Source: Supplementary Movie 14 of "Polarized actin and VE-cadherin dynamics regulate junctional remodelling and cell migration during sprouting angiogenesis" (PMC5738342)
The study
The authors film human umbilical vein endothelial cells (HUVEC) in culture, and vessel sprouts, to study how cell junctions, the actin cytoskeleton and cell movement are controlled when the growth factor VEGF is present.

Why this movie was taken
It tests EHT1864, an inhibitor of the small GTPase Rac. Left, phase contrast of confluent HUVEC: top, EHT1864 plus VEGF (label misspelled "VGEF"; the paper describes 30 min EHT1864 pre-treatment); bottom, VEGF alone. Clock hh:mm, 00:00 to about 21:00; scale bars 100 µm. Right, fluorescence of HUVEC expressing LifeAct-EGFP (green, labels actin filaments), before (left) and after (right) EHT1864, apparently the same field. Clocks mm:ss, both starting at 00:00, reaching about 17:00 (before, marked "repeat" at the end) and about 114:30 (after); scale bars 25 µm. The panels therefore run at different speeds. Whether VEGF is present in the fluorescence panels is not stated. The picture fades out at the end.

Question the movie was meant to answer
Does inhibiting Rac affect cell shape and movement in VEGF-treated cultures, and does it affect actin structures at the cell edges?

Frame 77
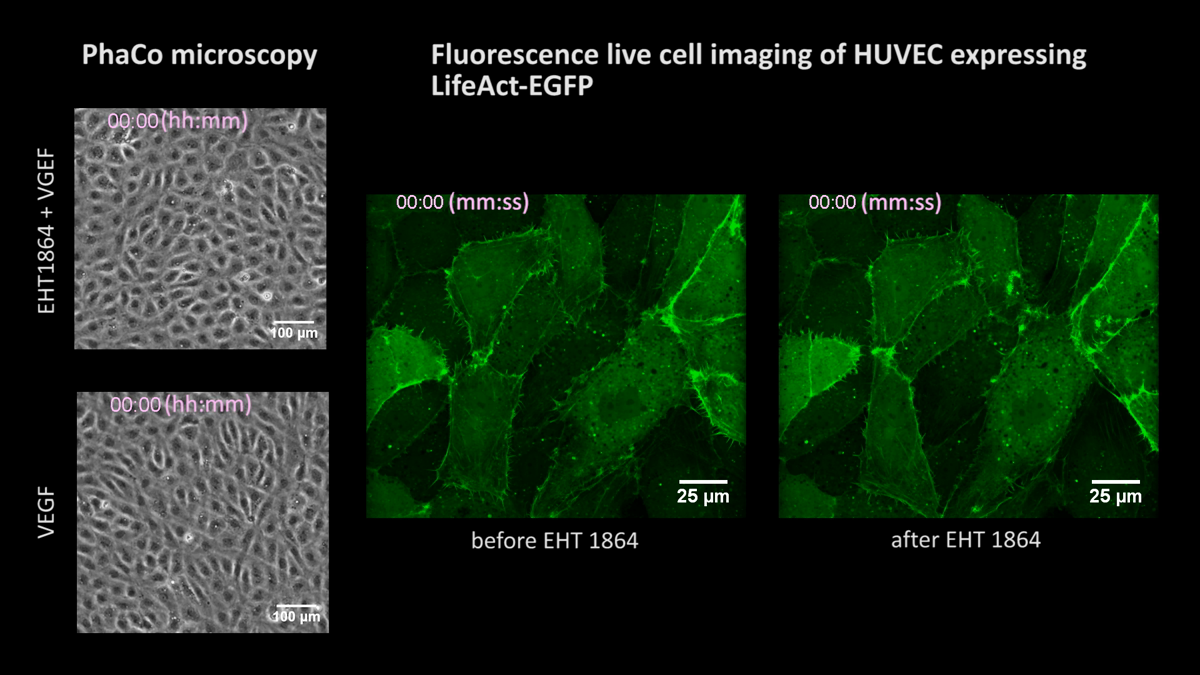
HUVEC form a one-cell-thick endothelium, tied together by VE-cadherin junctions that are anchored to actin. From other work, VEGF acts through VEGFR2 to loosen and remodel these contacts, so cells elongate and migrate while the sheet stays closed. Rac normally drives Arp2/3-dependent branched actin through the WAVE complex, pushing out lamellipodia, including small ones at junctions that renew adhesion between neighbours (junction-associated intermittent lamellipodia, PMC7815704). EHT1864 holds Rac inactive, so the experiment asks whether VEGF-driven shape change and movement, and the actin protrusions at cell edges, depend on it.

At the start, both phase-contrast cultures are confluent, with closely packed, mostly polygonal cells. The VEGF-only sheet already holds patches of elongated cells, so its later shape must be judged against this baseline. LifeAct-EGFP expression is uneven, which lets bright cells' edges stand out against dim neighbours. Before the drug, actin is concentrated at the borders, and fine filopodia-like spikes fringe several cells. In the first post-drug frame, the lower central cell is narrower and several borders are straighter, but broad actin clumps still sit beside the upper cell, at its lower tip and inside the right-hand contact. Junctional actin therefore looks largely intact at this moment, and the shape differences may simply reflect movement between the two frames.

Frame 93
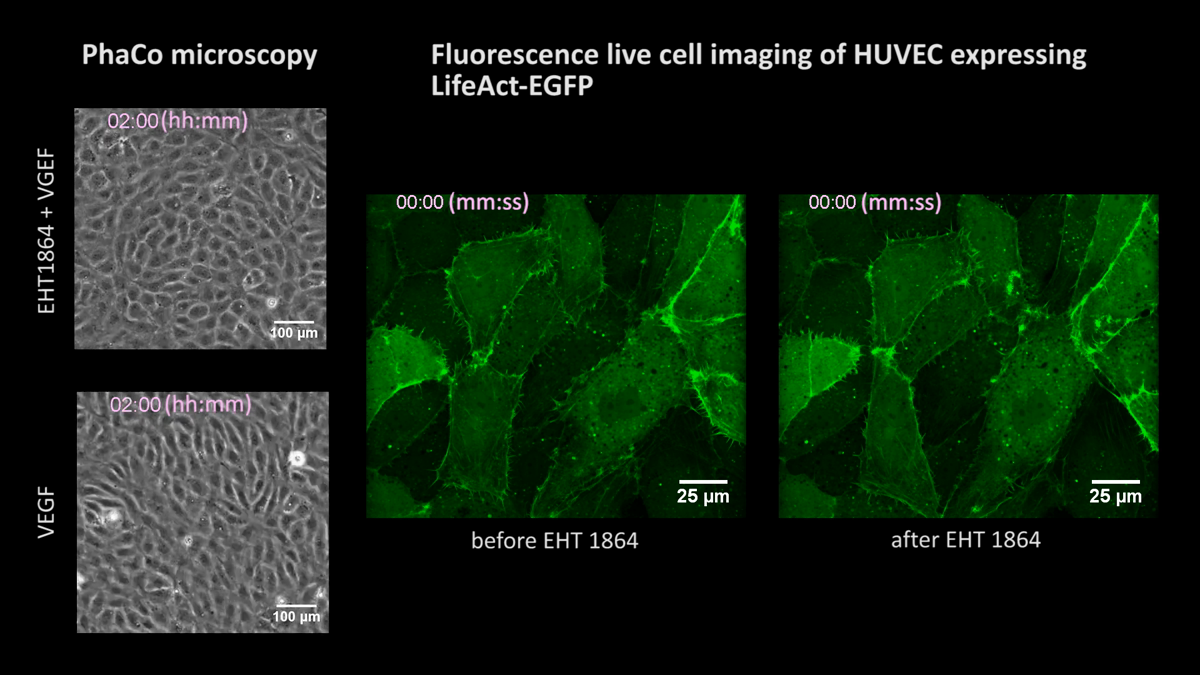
Within two hours the two sheets begin to diverge. With VEGF alone, more HUVEC become slender and lie side by side in local groups, extending the elongation already present at the start, and the monolayer stays closed. VEGF signalling is probably reorganising actin and junctions so that neighbours lengthen and slide together. With Rac inhibited, most cells stay polygonal despite VEGF. Their borders show as thin, bright outlines around paler cell bodies, which suggests flatter cells, though a focus shift would also lower the contrast. The sheet shows no widespread gaps, so blocking Rac has not broken cell-cell adhesion at this stage.

Bright, rounded cells appear in the VEGF culture by 01:00 and 02:00. They could be entering mitosis or detaching; division is not visible here. The rounded cell in the inhibited sheet was there from the start and barely moves.

The LifeAct recordings are still held at 00:00, so they add nothing yet about actin dynamics.

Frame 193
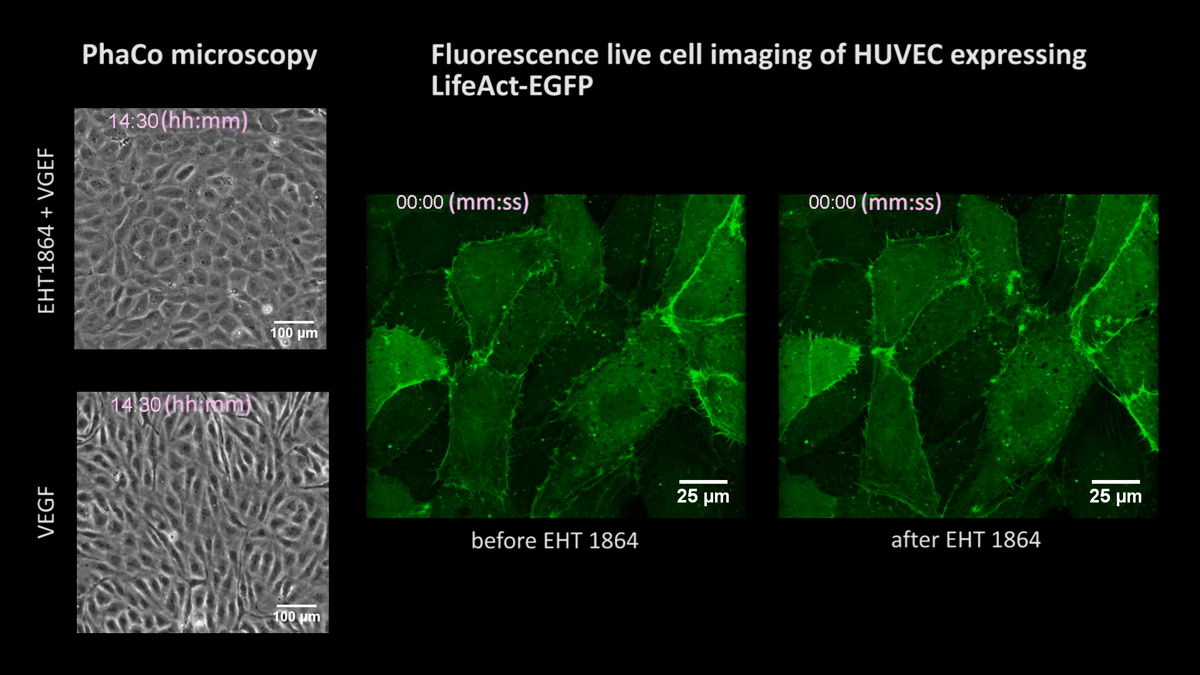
With VEGF alone, HUVEC go on remodelling from a mixed sheet into streams of slender cells. The parallel groups seen at 02:00 break up and re-form elsewhere, so alignment is dynamic and cells probably change neighbours. The sheet moves by roughly 5 µm per hour on average through most of this interval. Elongation becomes most marked from about 10:30, with narrow, bright-edged spindles by 14:30, although patches of rounder cells persist. The sheet shows no wide gaps, so junctions are probably being remodelled rather than lost.

With Rac inhibited, most cells remain polygonal and low in contrast after 14 hours, and they move only about 1.5–2.5 µm per hour, less than half as fast. Their borders still shift and a few cells elongate, so the sheet is not frozen, but it forms no comparable streams. This fits a need for Rac-driven, Arp2/3-branched actin in VEGF-induced elongation and cell rearrangement; reduced general cell health is an alternative, though the intact monolayer argues against gross toxicity. Without an untreated culture here, VEGF's own contribution cannot be isolated.

The LifeAct recordings remain at 00:00, so the actin mechanism is still untested.

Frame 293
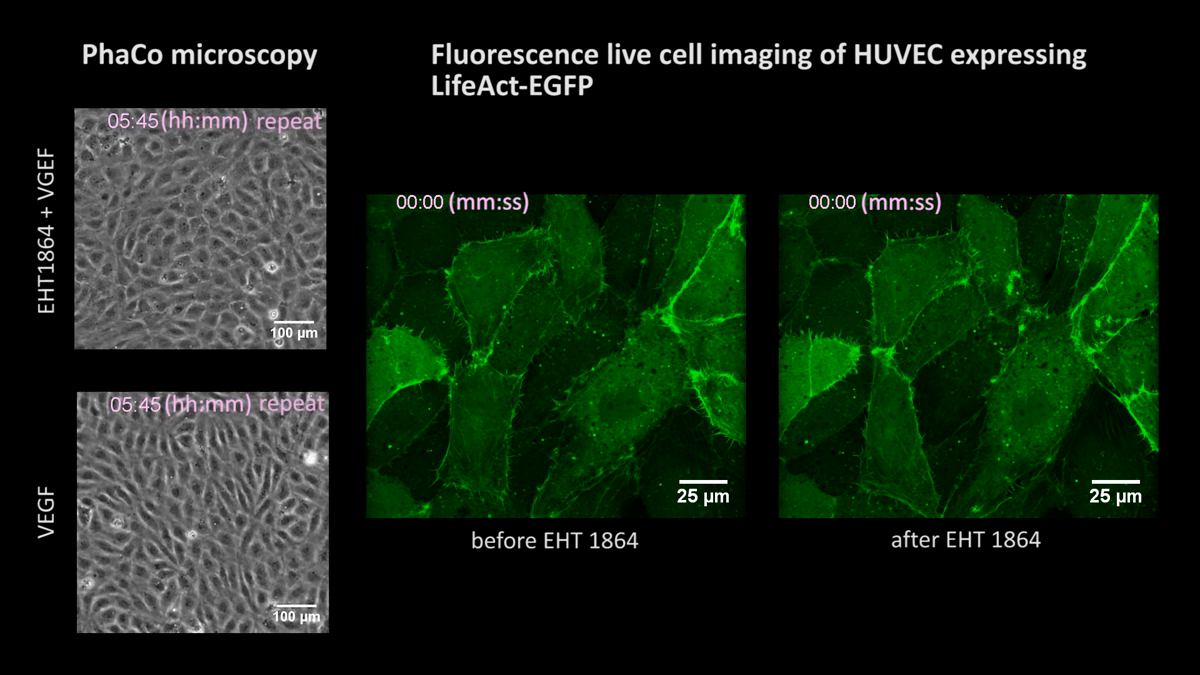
With VEGF alone, HUVEC carry their elongation further up to 20:45: from 16:30 to 18:30, very slender, bright-edged cells line up end to end, and by 20:45 they form long, winding cords between patches of rounder cells. Their bright edges suggest that these cells have thickened or partly overlap their neighbours. The cords are probably built by cells following one another while still joined, as they lie in a sheet that stays largely closed. The sheet as a whole has slowed, to somewhat under 4 µm per hour, as the cords settle.

The Rac-inhibited sheet forms no such cords. Some of its cells lengthen by 20:45, and its movement picks up from about 1.5 µm per hour at mid-run to nearly 3 µm per hour late on. Slow reshaping therefore continues, perhaps through Rac-independent actin or fading drug action, and the gap in speed between the two sheets narrows.

The return to shorter cells at 05:45 is the replay, not a recovery. A rounded cell in each sheet stays in nearly the same place for hours, too long for mitosis, so these are more likely dead or poorly attached. The LifeAct recordings have still not started.

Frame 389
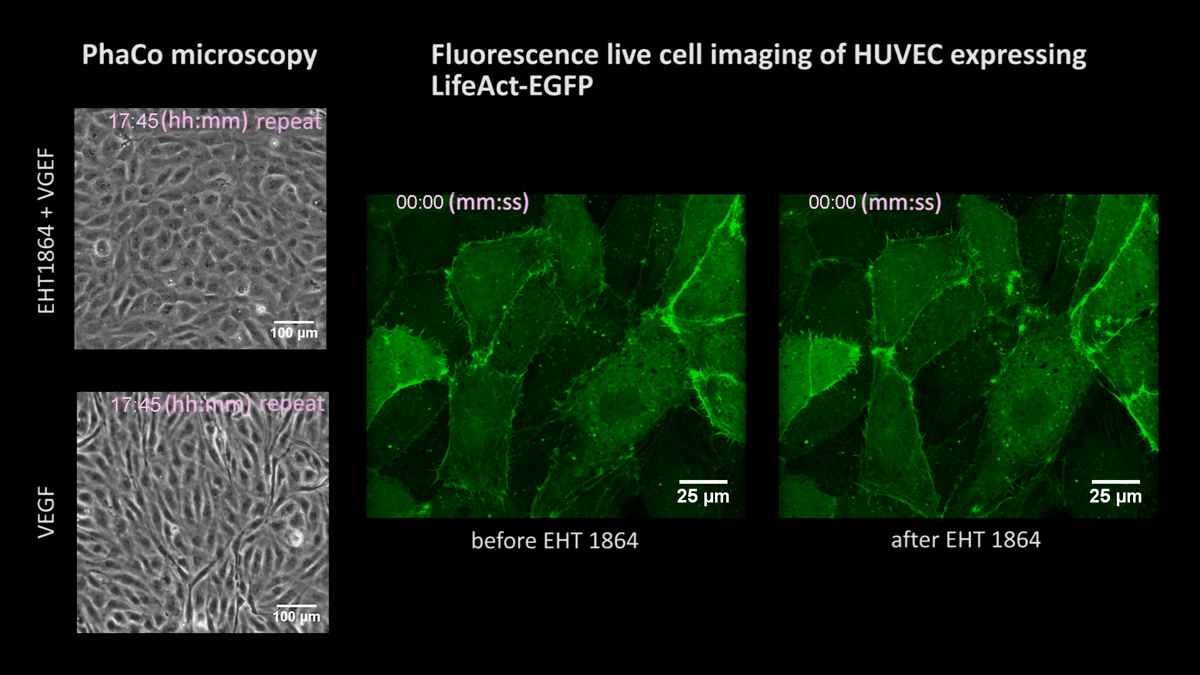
On the replay, HUVEC under VEGF alone again pass from short, locally aligned groups to long cords, and the order is clearer. Slender cells begin to join end to end by about 11:45, not 16:30 as I implied earlier. One winding cord then lengthens along roughly the same path to 17:45, while the cells beside it stay shorter and partly swirl around it. Once formed, a cord therefore outlasts the early, shifting groups, perhaps because joined cells pull on and guide one another through VE-cadherin and actin.

In the Rac-inhibited sheet, borders bend gradually, with some elongation near the lower edge, but no cord forms. Dark nuclear spots are about as numerous at 17:45 as at 00:00, so this sheet has not clearly thinned out. The VEGF-only sheet looks more crowded by comparison, though its slender, overlapping cells make any count rough. Since both sheets began at similar density, crowding alone probably does not explain why only one aligned.

The LifeAct recordings remain at 00:00.

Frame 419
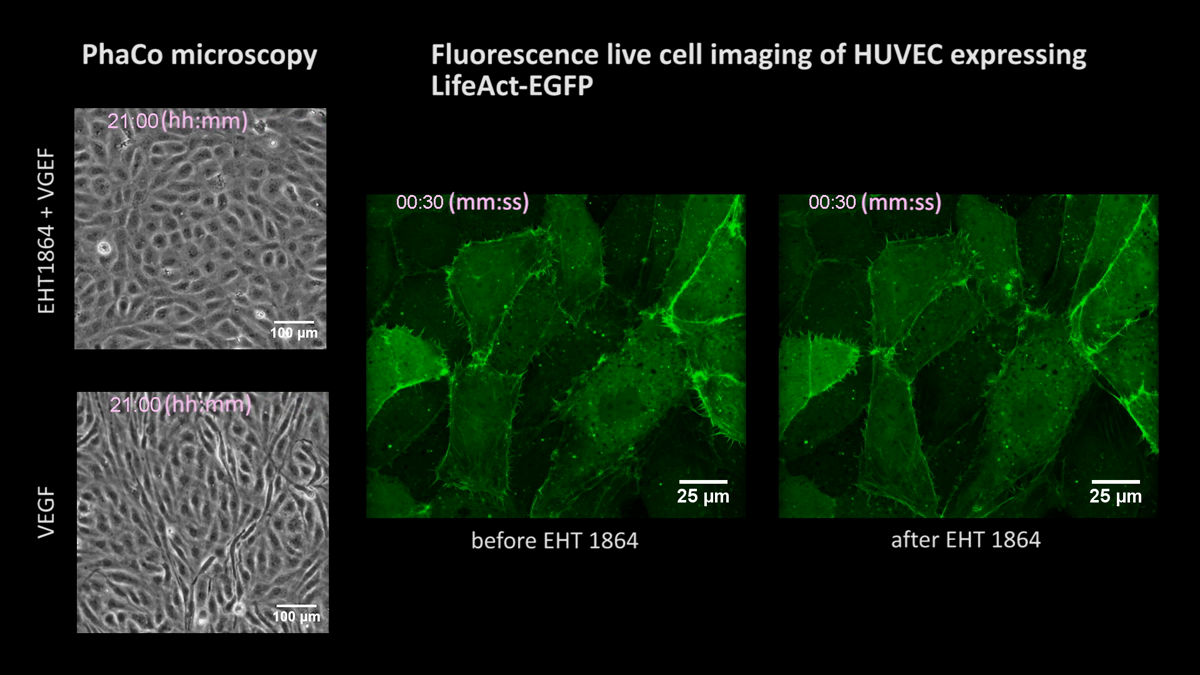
With VEGF alone, HUVEC keep and consolidate their cord to the end of the run. From 17:45 to 21:00 it holds nearly the same course while slender cells along it come to lie in closer parallel rows, and patches of shorter cells persist beside it. Neighbours are probably sliding along one another while staying joined, so the cord remains as its members shift. A rounded cell beside it is gone by 20:45, and another appears near the lower edge; whether the first respread, divided or floated away cannot be told.

The Rac-inhibited sheet ends closed and mostly cobblestone-like, with some elongated cells near its lower edge. One cell that blebbed and rounded up at about 16:45 is still round at 21:00, more than four hours later, so it is more likely dying than dividing.

The LifeAct recordings have now started. Within 30 seconds after EHT1864, the actin clumps at the contacts have already lost about a fifth of their peak LifeAct signal, against under a tenth in the cell bodies, while before the drug they change little. This could be the first effect of Rac loss, but 30 seconds is too short to judge protrusion.

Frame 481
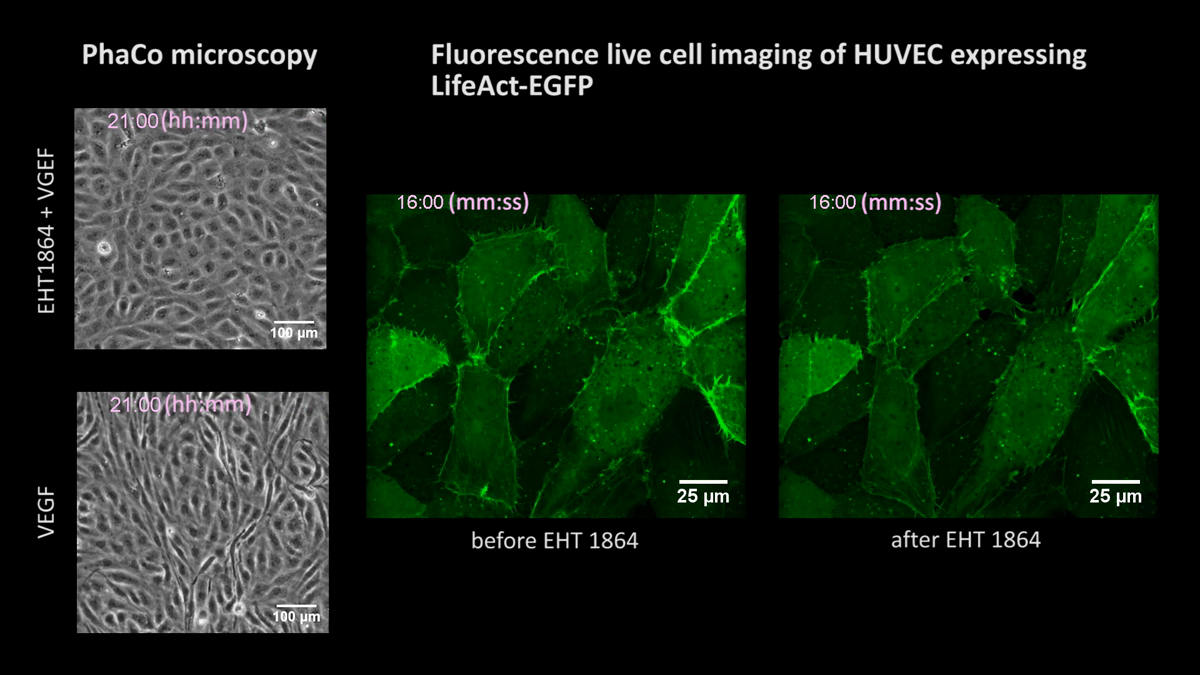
After EHT1864, HUVEC lose most of the concentrated actin at their contacts within about three minutes, and gaps begin to open almost at once. The clump beside the upper cell, the dense knot at its lower tip and the mesh inside the right-hand contact all fade from 00:00 to about 03:00, far more than the cell bodies do, and the thick band along the bright right-hand cells thins. Dark spaces appear at two cell meeting points, above the large central cell, by 02:00–02:30; the larger reaches about 70 µm² by 08:00. A slit between the right-hand cells also lengthens, crossed by fine strands, and a further narrow opening forms beside the bright right-hand cell by 14:00–16:00. Short-lived branched actin has probably lost its Rac-driven renewal, leaving contacts uncovered while tension pulls on them. Short spikes survive, consistent with filopodia needing less Rac. Part of the general dimming near 06:00 reverses across the whole field, so that part is likely focus.

Before EHT1864, the cells keep renewing actin at their edges. Spikes shift, clusters change shape, and a dark patch above the large central cell, never as dark as the later gaps, opens at about 06:00 and is covered again by 14:00 as lacy actin spreads across it. Untreated neighbours can therefore re-cover such a site within minutes.

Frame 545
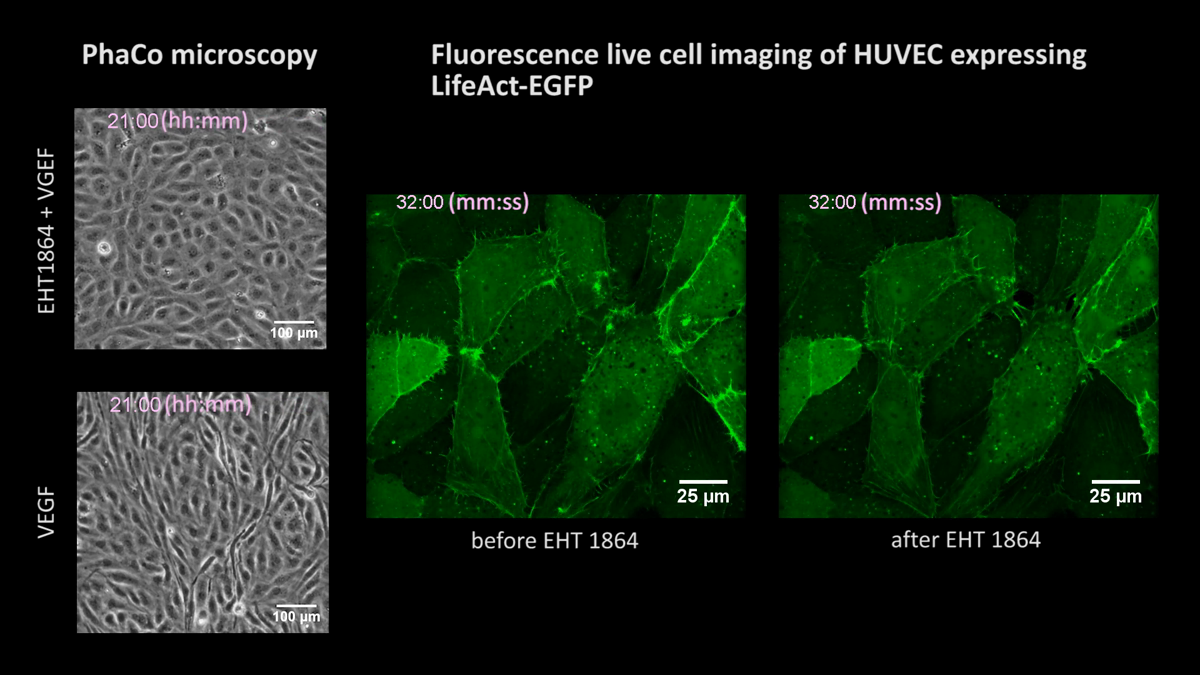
Before EHT1864, HUVEC repeatedly build and dismantle small actin-rich patches at their contacts. One appears beside the upper cell by 19:00 and changes form through 32:00. Another spreads into a mesh inside the bright right-hand contact at 29:00, then shrinks while a curved actin border remains. Their broad shape and minute-scale turnover suggest small junctional lamellipodia, probably Arp2/3-driven, in which one cell overlaps its neighbour and renews VE-cadherin contact. The lower central cell also narrows, so cell outlines now shift too.

After EHT1864, comparable patches are hard to find, while short spikes and thin strands persist. The largest dark space above the central cell holds near 65–70 µm². The small one beside it shrinks sharply by about 20:00, so some coverage is still possible, while the slit between the right-hand cells stays open, bridged by strands, and the narrow opening beside the bright right-hand cell has grown. The right-hand border looks brighter again by 32:00, but cell bodies brighten in step, so most of this is an overall intensity change and the band remains much thinner than at 00:00. Edges are not frozen: parts of the upper cell's left border advance by about 5 µm, slowly and fringed by spikes.

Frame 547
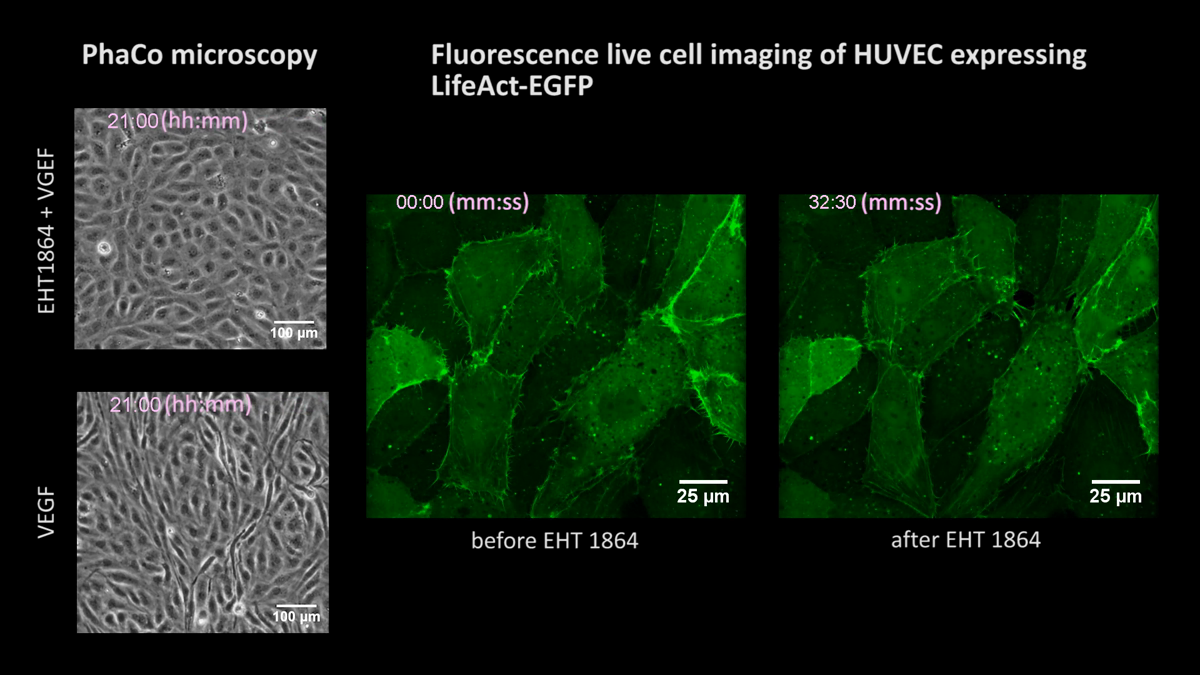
The return to 00:00 before EHT1864 is the replay, not a recovery, but it shows how far untreated HUVEC remodel in 32 minutes. At 00:00 the lower central cell is broad and nearly rectangular, and dense spikes fringe it and its upper neighbour. By 32:00 it had tapered, the upper cell's left border had straightened, and the thick, branched actin at the right-hand junction had become a curved border enclosing a mesh. Neighbours were therefore probably shifting and overlapping while their contacts held.

The first post-drug frame closely matches 32:00 before the drug, with the same tapered cell, actin clumps and mesh, so the two recordings probably follow each other within a minute or so. The narrower cell and straighter borders at the start of the post-drug recording had thus arisen before EHT1864, whereas the loss of the clumps and the opening of dark spaces came after it. One small dark spot at the outer end of the right-hand contact was already present by 28:00–32:00 before the drug, so the slit there is weaker evidence than the spaces above the large central cell. Those spaces persist, with no clear change by 32:30.

